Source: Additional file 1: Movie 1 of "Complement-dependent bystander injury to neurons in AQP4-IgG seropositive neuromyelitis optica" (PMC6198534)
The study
Neuromyelitis optica is an autoimmune disease of the central nervous system in which autoantibodies (AQP4-IgG) bind aquaporin-4, a water channel on astrocytes. The authors use primary rat cell cultures and rat brain to study what AQP4-IgG plus complement does to astrocytes and neurons.

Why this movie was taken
To follow living cells in real time, alongside fixed and stained cultures. Primary cortical neurons (embryonic day 18 rats) are cocultured with primary cortical astrocytes (neonatal rats). Single panel: phase contrast (grey) with ethidium homodimer-1 (red), a dye in the medium that marks cells whose membrane has become permeable. No cell-type label is used; the paper tells the types apart by shape, astrocytes being very flat with a weak phase halo. 20x objective, 37 °C. Stated timing: one image every 2 min, 30 min baseline, then 2 h after adding 20 µg/ml AQP4-IgG and 2% human complement. The 91 frames do not fit this exactly, so the frame of addition is unsure. No clock or scale bar.

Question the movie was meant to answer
Does the appearance or membrane integrity of astrocytes and neurons change after the addition, and if so in which cells, where and when?

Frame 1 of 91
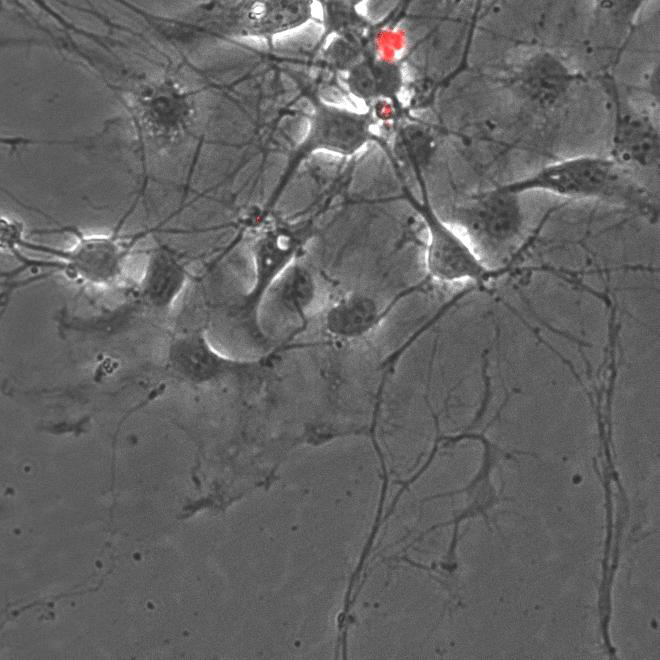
Cortical neurons here live on and among flat astrocytes, which normally buffer potassium, clear glutamate and move water through aquaporin-4 (AQP4) in their plasma membrane. Neurons are not known to express appreciable AQP4, so AQP4-IgG should bind astrocytes only. In other work, clustered antibody recruits C1q and starts the classical complement cascade, which ends in membrane attack complexes that perforate the membrane. The experiment asks whether that injury stays in astrocytes or also reaches neurons, through complement products spreading locally or through loss of astrocyte support.

At this point, presumably baseline, the living network looks intact. The neurons have thick, haloed somata, and their smooth, tapering dendrites and long, thin neurites run continuously without beading. Between and below them, cells judged to be astrocytes by their flatness are spread so thinly that mainly their oval nuclei, with dark nucleoli, and perinuclear granules show; their borders are hard to trace. Both sets of nuclei exclude ethidium homodimer-1, so their membranes are still sealed. The dye marks only a compact clump and a small rounded body in the upper neuronal cluster, plus a speck at a neurite crossing. These are probably cells or fragments that died earlier in culture, and they set the background against which new permeabilization must be judged.

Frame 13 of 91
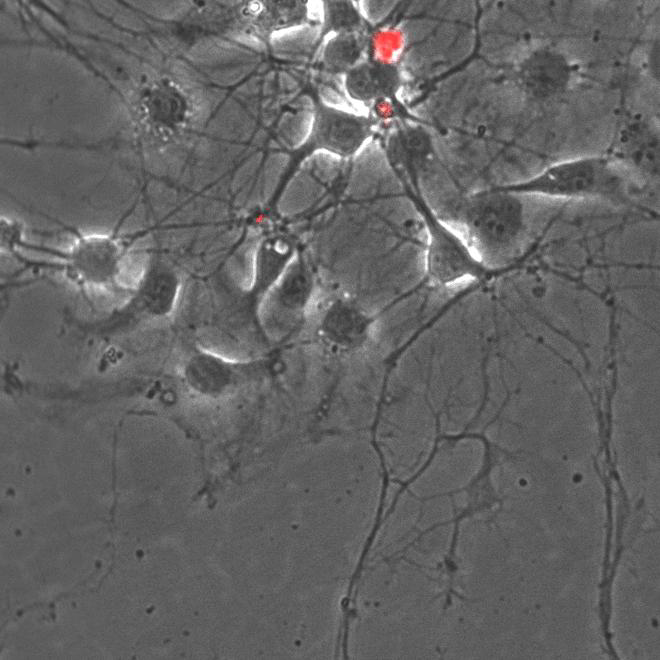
The coculture is still in a healthy, motile state, with no sign of complement attack. If the stated 2 min interval holds, about 24 min have passed, which fits the baseline period. The flat, probably astrocytic cells keep remodelling. Below the neuronal cluster, one nucleus moves gradually toward its neighbours, and the dark, ruffle-like patches along the thin sheet beneath it change shape and place. This is probably ordinary actin-driven movement of the cell margin, since nuclei keep their size and nucleoli, and no cell rounds up or swells.

The neurons hold their haloed somata and smooth, unbeaded dendrites. At the distal end of the branched neurite arbor, the tip spreads into a small, fingered ending a little beyond its earlier position, suggesting an active growth cone.

Ethidium homodimer-1 still marks only the same three sites. The speck at the neurite crossing enlarges slightly, but no intact nucleus takes up dye, so the membranes of both cell types remain sealed.

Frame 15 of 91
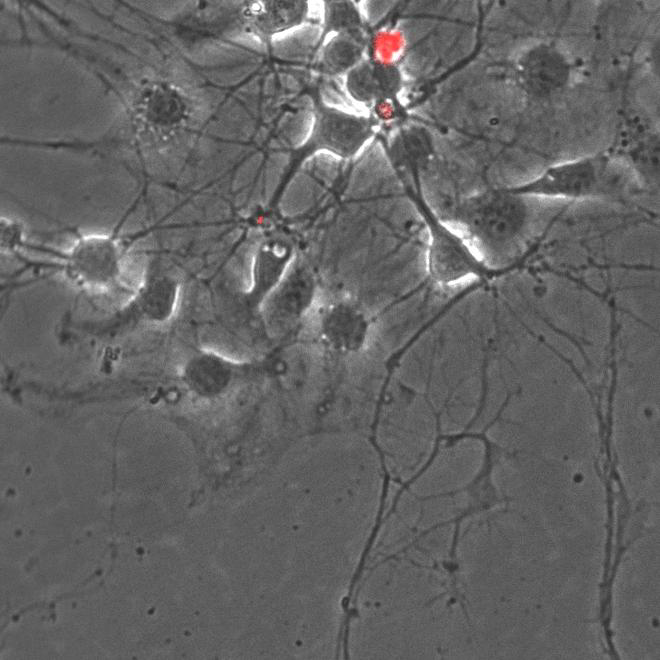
The coculture is still at baseline, and neither cell type has begun to change beyond its ordinary movement. Below the neuronal cluster the dark ruffles on the thin sheet fade and its margin becomes a smoother, fainter arc, but similar ruffles have come and gone since frame 1 and the sheet changes from image to image no faster than before. The flat, probably astrocytic cells keep compact, dark nuclei edged by bright halos that are as strong as at frame 13. Their cytoplasm and nuclei are therefore still dense, which argues against water entry.

By the stated timing this is about 28 min, near the end of the 30 min baseline, so addition of AQP4-IgG and complement should be close.

Ethidium homodimer-1 still marks only the earlier sites, so no new nucleus has become permeable. The neurons keep haloed somata and unbeaded dendrites; at the arbor tip, the fine fingers of the growth cone reshape.

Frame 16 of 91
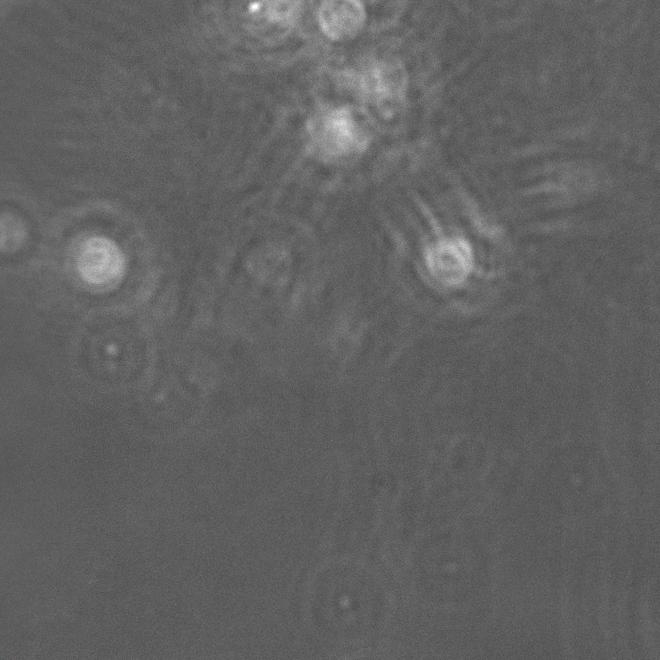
The cells cannot be judged at this moment, because the whole field has dropped out of focus, probably as the dish was disturbed to add AQP4-IgG and complement. At 2 min per image this is about 30 min, the stated end of baseline, so it is the best candidate so far for the time of addition, though the frame itself does not prove it.

The thick neuronal somata still show as blurred, rounded bright bodies at their previous sites, so these neurons have stayed attached. The flat, probably astrocytic cells and fine neurites are too thin to be seen out of focus; their disappearance is not lysis or retraction. Likewise, the loss of ethidium homodimer-1 signal from all three sites is not membrane resealing, since DNA-bound dye would not vanish that fast.

One image earlier the flat cells still had dense nuclei and bright halos. If addition happens here, they enter it uninjured, and frame 15 is the state against which any complement effect should be judged.

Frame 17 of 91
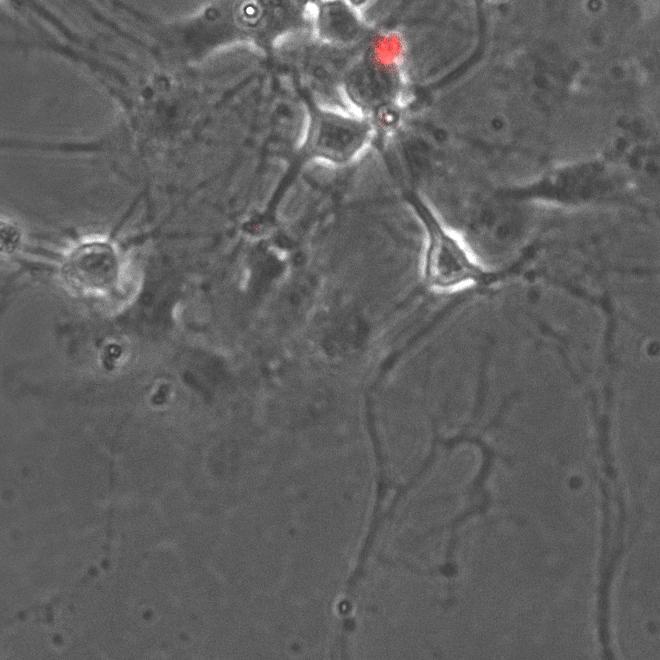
The neurons come back into view attached and sealed, but the flat, probably astrocytic cells do not come back as they were. The neuronal somata keep their shape and bright halos, their thick dendrites remain continuous, and the long neurites and branched arbor have neither detached nor fragmented. Ethidium homodimer-1 again marks the same three sites and no new nucleus, confirming that its disappearance at frame 16 was optical.

The flat cells have lost the dark nuclei and bright halos they had at frame 15. Focus is still soft and takes roughly a quarter of the contrast from the neurites, but the flat cells have lost more than half of theirs, so part of the change is probably real: water entering and diluting their cytoplasm and nuclei. A different focal plane could still account for some of it.

The dark knob at the arbor tip, present since frame 1, persists, while the fine fingers beyond it are too blurred to judge.

If AQP4-IgG and complement have just gone in, astrocytes with many AQP4 targets would be the first cells expected to respond.

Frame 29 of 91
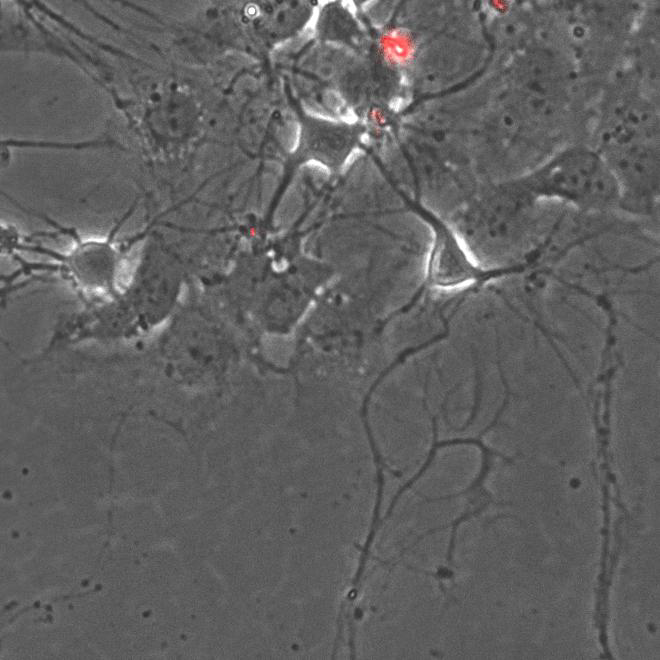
The flat cells, probably astrocytes, have swollen and then begun to retract, while the neurons beside them hold their shape. By frames 18 to 19 fine neurites regain about nine tenths of their earlier contrast, yet the flat-cell layer stays near half. Their once compact, dark nuclei are wide and pale around distinct nucleoli, their halos are gone, and in the flat cell left of the cluster the nucleus widens by about a third by frame 21. Water entry into cytoplasm and nucleus fits this best, as expected if complement pores open astrocyte membranes to ions, though thinner spreading could look similar. If addition was near frame 16, swelling took no more than about 6 min.

From about frame 21, flat cells below the cluster develop bright, thick edges, and by frame 29 pale, angular spaces separate neighbours that had formed a continuous sheet. These margins are probably pulling back as calcium entry disturbs cytoskeleton and adhesion.

The nuclei still exclude ethidium homodimer-1, so swelling precedes detectable permeabilization. A new dye-positive spot enters at the upper edge by frame 27, its cell type unclear. Neuronal somata and dendrites remain intact.

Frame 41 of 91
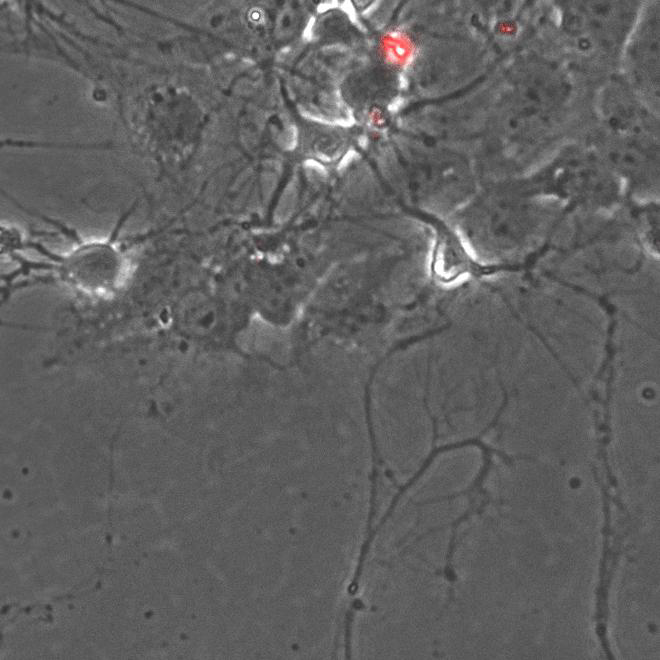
The swollen flat cells, probably astrocytes, keep pulling back, and the neurons show their first alterations. Beside the left neuron, the thickened flat cell loses its bright margin by about frame 35, leaving granular material. The thin sheet below the cluster withdraws from the open substrate, its ruffling has all but ceased by frame 33, and the pale gap beside it widens. Several pale nuclei nevertheless stand out more clearly, with rounded outlines and large nucleoli, so these are swollen, retracting cells rather than emptied ones.

In the central neuron, the nucleus becomes distinct within a previously uniform soma by about frame 33. In the right-hand neuron, a bright contour thickens inside the lower soma edge from about frame 35, and nearby proximal dendrites lose contrast. Because the distal arbor stays sharp, defocus alone is unlikely. These neurons are probably swelling or losing cytoplasmic density, through bystander complement attack, direct sensitivity to human complement, or secondary stress from failing astrocytes; the movie cannot separate these. In mouse cultures, 2% human complement without antibody killed most isolated neurons within 4 h (PMC5134246).

Ethidium homodimer-1 marks no new nucleus, so changes in shape and volume still run ahead of detectable dye entry.

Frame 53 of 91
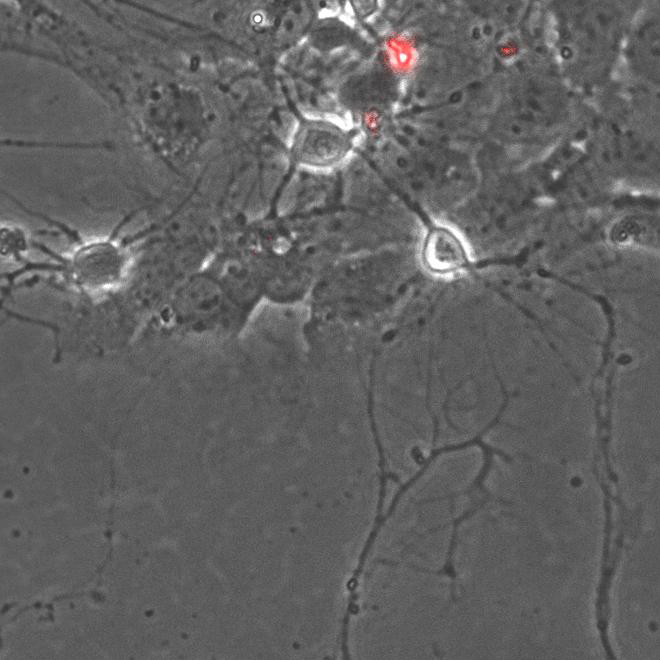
Injury is now unmistakable in the neurons: their somata round up and their processes beside the failing flat cells break down. The central neuron changes first, around frames 47 to 49, as its angular body becomes smoother and its nucleus stands out. The right-hand neuron follows by frames 51 to 53, collapsing from a tapered shape into a compact teardrop. Its strong, continuous halo argues for rounding, perhaps with swelling, rather than lysis.

Near the cluster, dendrites thin and bead, and fine connecting neurites disappear. The bent upper end of the neurite feeding the arbor shrinks back to a dark knob, yet the distal arbor largely persists, so damage is regional. Calcium-driven cytoskeletal breakdown is probable, triggered by bystander complement, excitotoxicity or lost adhesion.

The flat cells, probably astrocytes, keep distinct outlines and visible, pale nuclei, and their contrast recovers slightly as they draw together, so they have not lysed outright. Ethidium homodimer-1 marks no new nucleus, so neuronal collapse also precedes detectable dye entry.

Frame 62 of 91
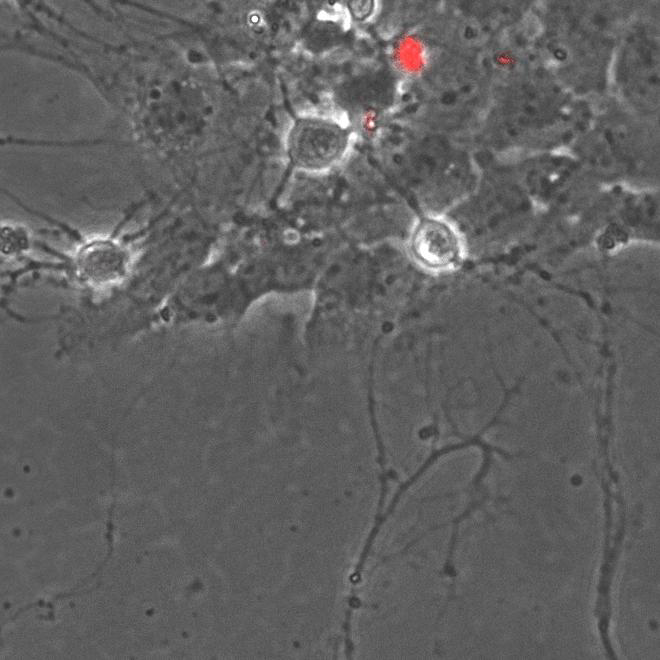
The right-hand and central neurons are now swelling rather than just pulling in. Between frames 53 and 62 the right-hand teardrop becomes a nearly spherical soma with a mottled interior, and the projected area of each of these two somata grows by about a tenth. Water is probably following sodium and chloride into cells that can no longer regulate their volume, through sublytic complement pores or excitotoxic channel opening. Their halos and absence of dye suggest the membranes still hold back ethidium homodimer-1. The left neuron does the opposite: its soma shrinks by about a tenth, so neighbours do not fail in one uniform way.

Processes near the somata continue to fail: the dendrite linking the central and right-hand neurons thins toward the central soma, and the right-hand neurite becomes a chain of beads. The thicker distal arbor persists, although its finest upper branches shorten.

The old dye-positive clump begins to shift away from the cluster at about frame 60, probably loosening as the cells around it retract. Its signal looks more uniform as its bright phase spot disappears, so this is weak evidence for new permeabilization. The flat cells take up no visible dye, and those right of the cluster gain sharper borders.

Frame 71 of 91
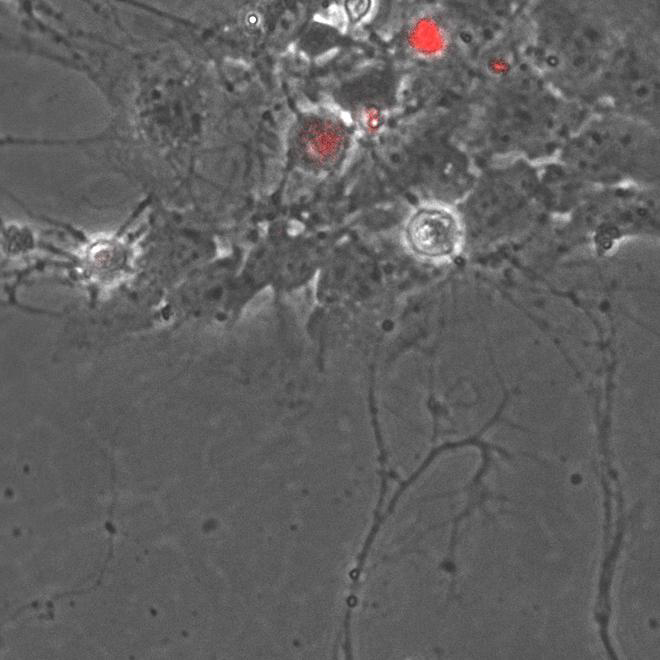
The central neuron has now lost its membrane barrier, the first intact soma here to do so unambiguously. Its soma swells by nearly a third from frame 62 to 70 and its halo dims from about frame 65; ethidium homodimer-1 then appears faintly over its nucleus at about frame 67 and builds through frame 71. The accelerating swelling suggests that ion and water entry overwhelmed volume control just before the membrane opened to the dye. Dye entry comes about 20 frames after rounding, so volume and cytoskeletal failure clearly preceded it. The left neuron, already slightly shrunken, shows traces of dye over its soma from about frame 65, but far more weakly.

The right-hand neuron remains haloed and dye-free despite its marked swelling, so swelling does not by itself mean permeability. Its link to the central neuron thins but can still be traced.

The flat cells, presumed astrocytes and the expected antibody targets, still show no nuclear dye. Sublytic injury, repair or weak signal from thin nuclei could explain this. Neuronal permeabilization fits bystander complement, but direct sensitivity to human complement or secondary excitotoxic death remains possible.

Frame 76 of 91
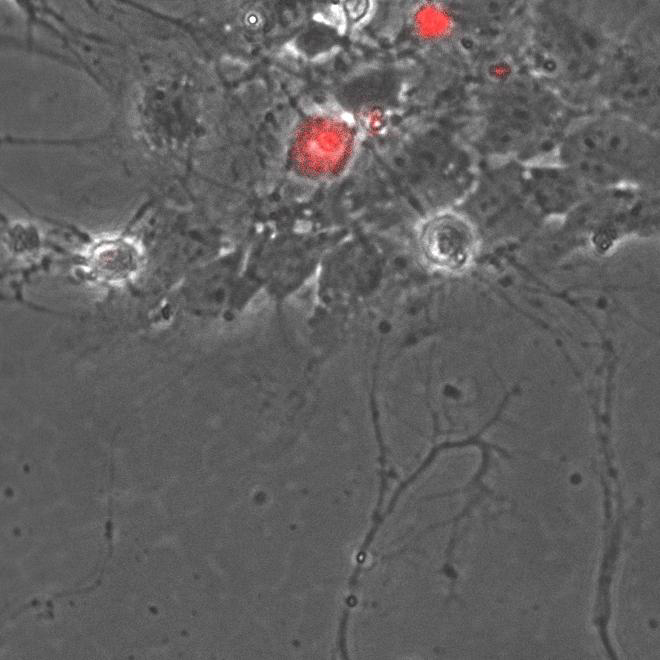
The central neuron's membrane failure is now running to completion. Ethidium homodimer-1 rises steadily, more than fourfold from frame 71 to 76, spreading from the nuclear region across the whole soma while a compact body within the nucleus, probably the nucleolus, stays brightest. The cytoplasmic signal probably reflects dye binding neuronal RNA as well as DNA. The progressive rise suggests sustained leakage without effective resealing.

The left neuron's dye stays weak, so its permeability is limited or uncertain. The right-hand neuron still excludes dye, but its halo weakens, its interior turns greyer and its soma shifts away from the central neuron, suggesting falling cytoplasmic density and loosening adhesion. The straight process between them persists as a thin strand.

The arbor's finest upper extension shrinks to a knob, while thicker branches persist. Several flat, presumed astrocytic cells retain visible, dye-free nuclei, so detectable permeabilization remains clearest in a neuron, though its trigger is unresolved.

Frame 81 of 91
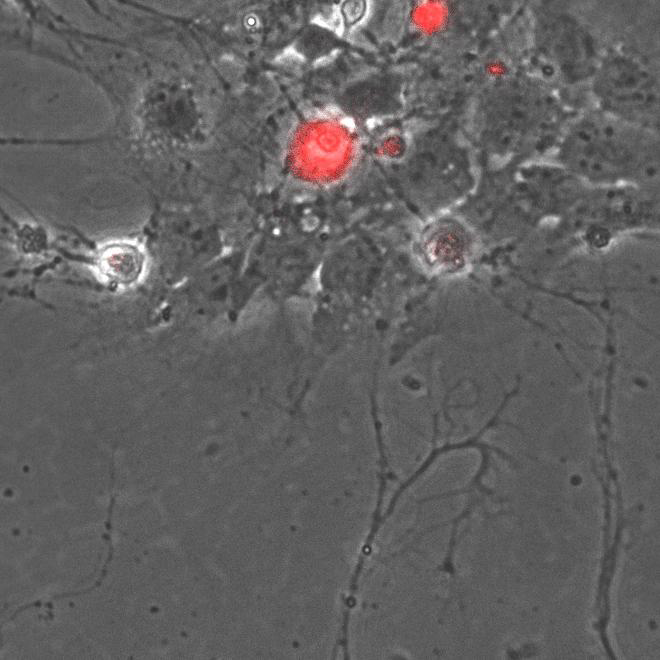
The right-hand neuron now loses its membrane barrier as well, so permeabilization is no longer confined to one neuron. Its soma turns greyer from frame 77, ethidium homodimer-1 appears over the nuclear region at about frame 78, and the patchy signal builds slowly to frame 81. As in the central neuron, cytoplasmic density falls as dye enters, this time roughly 25 frames after rounding. The delay suggests that prolonged volume and ion failure, or accumulating pores, eventually exceeded membrane repair.

The left neuron follows a different course: its angular soma becomes a smooth sphere with a bright halo and its upper process withdraws, while its weak dye stops rising at about frames 78 to 80, so leakage is probably limited. The central neuron's signal rises more slowly.

The flat, presumed astrocytic cell left of the cluster, pale since frame 17, darkens again and regains a bright surround, its nuclear region approaching its baseline density by about frame 80. It admits no dye, so it may be pumping out water behind a resealed membrane, though terminal condensation could look similar. The dark, flat nucleus beside the central neuron shows no sustained dye. The distal arbor largely persists.

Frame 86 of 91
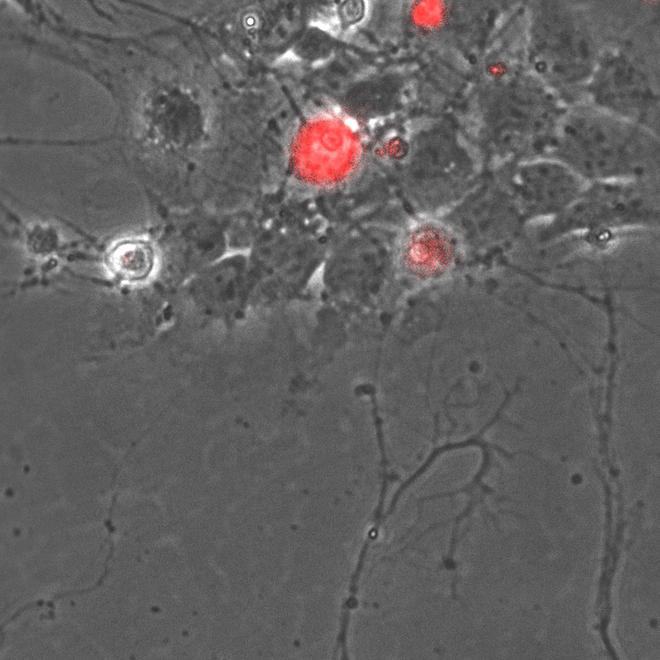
The right-hand neuron now follows the course set by the central neuron. Ethidium homodimer-1 over it rises nearly fivefold from frame 81 and spreads from the nuclear region across the soma, while its halo dims, so leakage is sustained and its membrane is not resealing effectively. The soma also drifts back toward the flat cells below the cluster, probably because its anchoring has failed. The central neuron's dye still creeps up, but far more slowly than before. The left neuron, still haloed, gains no clear dye, so membrane failure remains asynchronous between neighbours.

The distal processes do not fail in step with these somata. The neurite feeding the arbor keeps its thin upper stretch and thicker lower part, and the dark body at its side is a loose particle that wanders past it from about frame 81, not a retraction bulb. The arbor itself persists.

The flat, presumed astrocytic cells still show bright-edged, angular gaps and have drawn into separate, outlined bodies, and the one left of the cluster stays dense and dye-free. No dye builds over the dark nucleus beside the central neuron, so astrocyte permeabilization remains unproven.

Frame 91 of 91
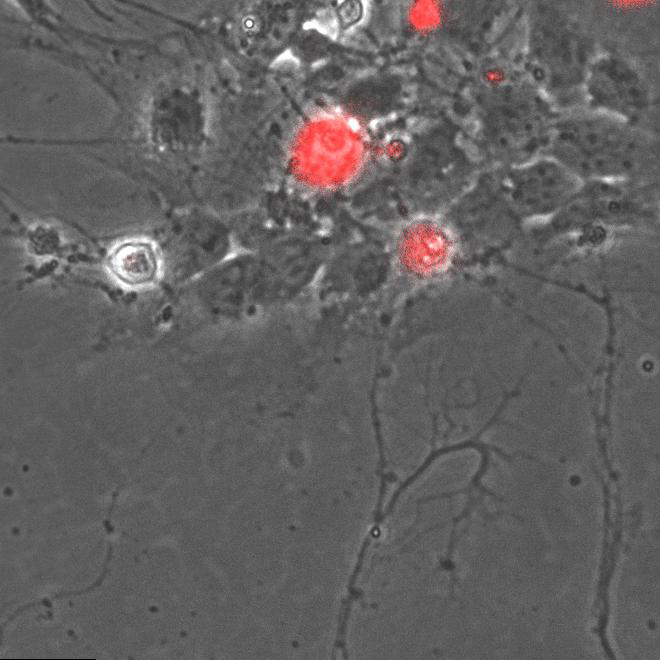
The right-hand neuron's membrane failure nears completion: ethidium homodimer-1 doubles from frame 86 until it covers most of the soma by frame 91, still dimmer than in the central neuron, whose signal edges up by only about a tenth. The left neuron keeps its bright halo and weak dye, so it ends the movie rounded but not clearly permeable. A strongly dye-positive body enters the upper right edge from about frame 85 and partly leaves again; it is probably a dead cell or fragment drifting in, and its type is unclear.

The neurite feeding the arbor and the arbor itself persist. At the lower left, a thin neurite loses its faint upper stretch.

One angular gap between the flat, presumed astrocytic cells narrows, so they are still swelling or shifting. The flat cell left of the cluster ends dense and bright-edged, and visible flat-cell nuclei remain dye-free.

The movie thus shows flat-cell swelling and retraction first, then neuronal rounding, and dye entry last. This order fits bystander complement injury, but cannot exclude direct attack by human complement, excitotoxicity or lost astrocyte support without complement-inhibited, astrocyte-free or antibody controls.

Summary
AQP4-IgG is expected to bind aquaporin-4 on astrocytes and start complement there; neurons should lack the target. At the stated 2 min per image, the coculture is intact until the field defocuses at frame 16 (30 min), the likely but unproven time of addition. Flat cells, probably astrocytes, change first and fast: by frames 18 to 19 (34 to 36 min) their nuclei are wide and pale, their halos are gone and their contrast is halved, while neurites keep about nine tenths of theirs, so they have probably swollen. From frame 21 (40 min) they retract and gaps open. Some neuronal somata alter by frame 33 (64 min). The central and right-hand neurons round up at frames 47 to 53 (92 to 104 min), then swell, while nearby dendrites thin and bead. Ethidium homodimer-1 enters the central neuron from about frame 67 (132 min) and the right-hand neuron from about frame 78 (154 min), and keeps rising. The left neuron shrinks, then rounds up, with only weak dye. The distal arbor largely persists. Visible flat-cell nuclei stay essentially dye-free to frame 91 (180 min), so volume and shape failure precede detectable permeabilization.

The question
Partly answered. Both cell types change appearance after the presumed addition: flat cells swell within about 6 min and then retract (frames 17 to 41), then neuronal somata and nearby processes fail (frames 33 to 62). Membrane integrity clearly fails in two neurons near the flat cells, the central one (frames 67 to 76) and the right-hand one (78 to 91). The left neuron's dye is too weak to call. Astrocyte permeabilization is not shown. The sequence fits bystander complement attack on neurons, but excitotoxicity or lost astrocyte support would look similar, and human complement may injure neurons directly: in mouse mixed cultures it killed about 30% of neurons without AQP4 antibody and about 70% with it (PMC5134246). Cell identity rests on shape, addition time is inferred, and the movie contains no control.

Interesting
First, the expected antibody targets swell within minutes yet exclude dye, while neurons admit it. Astrocytes may shed or repair complement pores better, perhaps with help from CD59, which protects rat astrocytes in culture (PMC5316191), or their thin nuclei may stain too weakly to see. The contrast is fairly sure, the cause is not. Test with labelled astrocytes, a brighter dye, C5b-9 staining and C6-depleted serum.

Second, neurons take about 18 to 27 frames (roughly 35 to 55 min) from rounding to dye entry, and both admit dye after their projected soma area has grown by about a fifth to a quarter from frame 53, suggesting a swelling stage that might be rescued. Confidence is moderate, with two neurons. Image calcium and volume, and add eculizumab or glutamate receptor blockers at set delays.

Third, the flat cell left of the cluster is pale and swollen from about frame 18, then darkens from about frame 75 and approaches its baseline density by frame 80, without dye. It may have resealed and regained volume control, or be condensing before death. Confidence is low, with one clear cell. Follow such cells for hours with a volume dye, and wash out complement to see whether they recover.

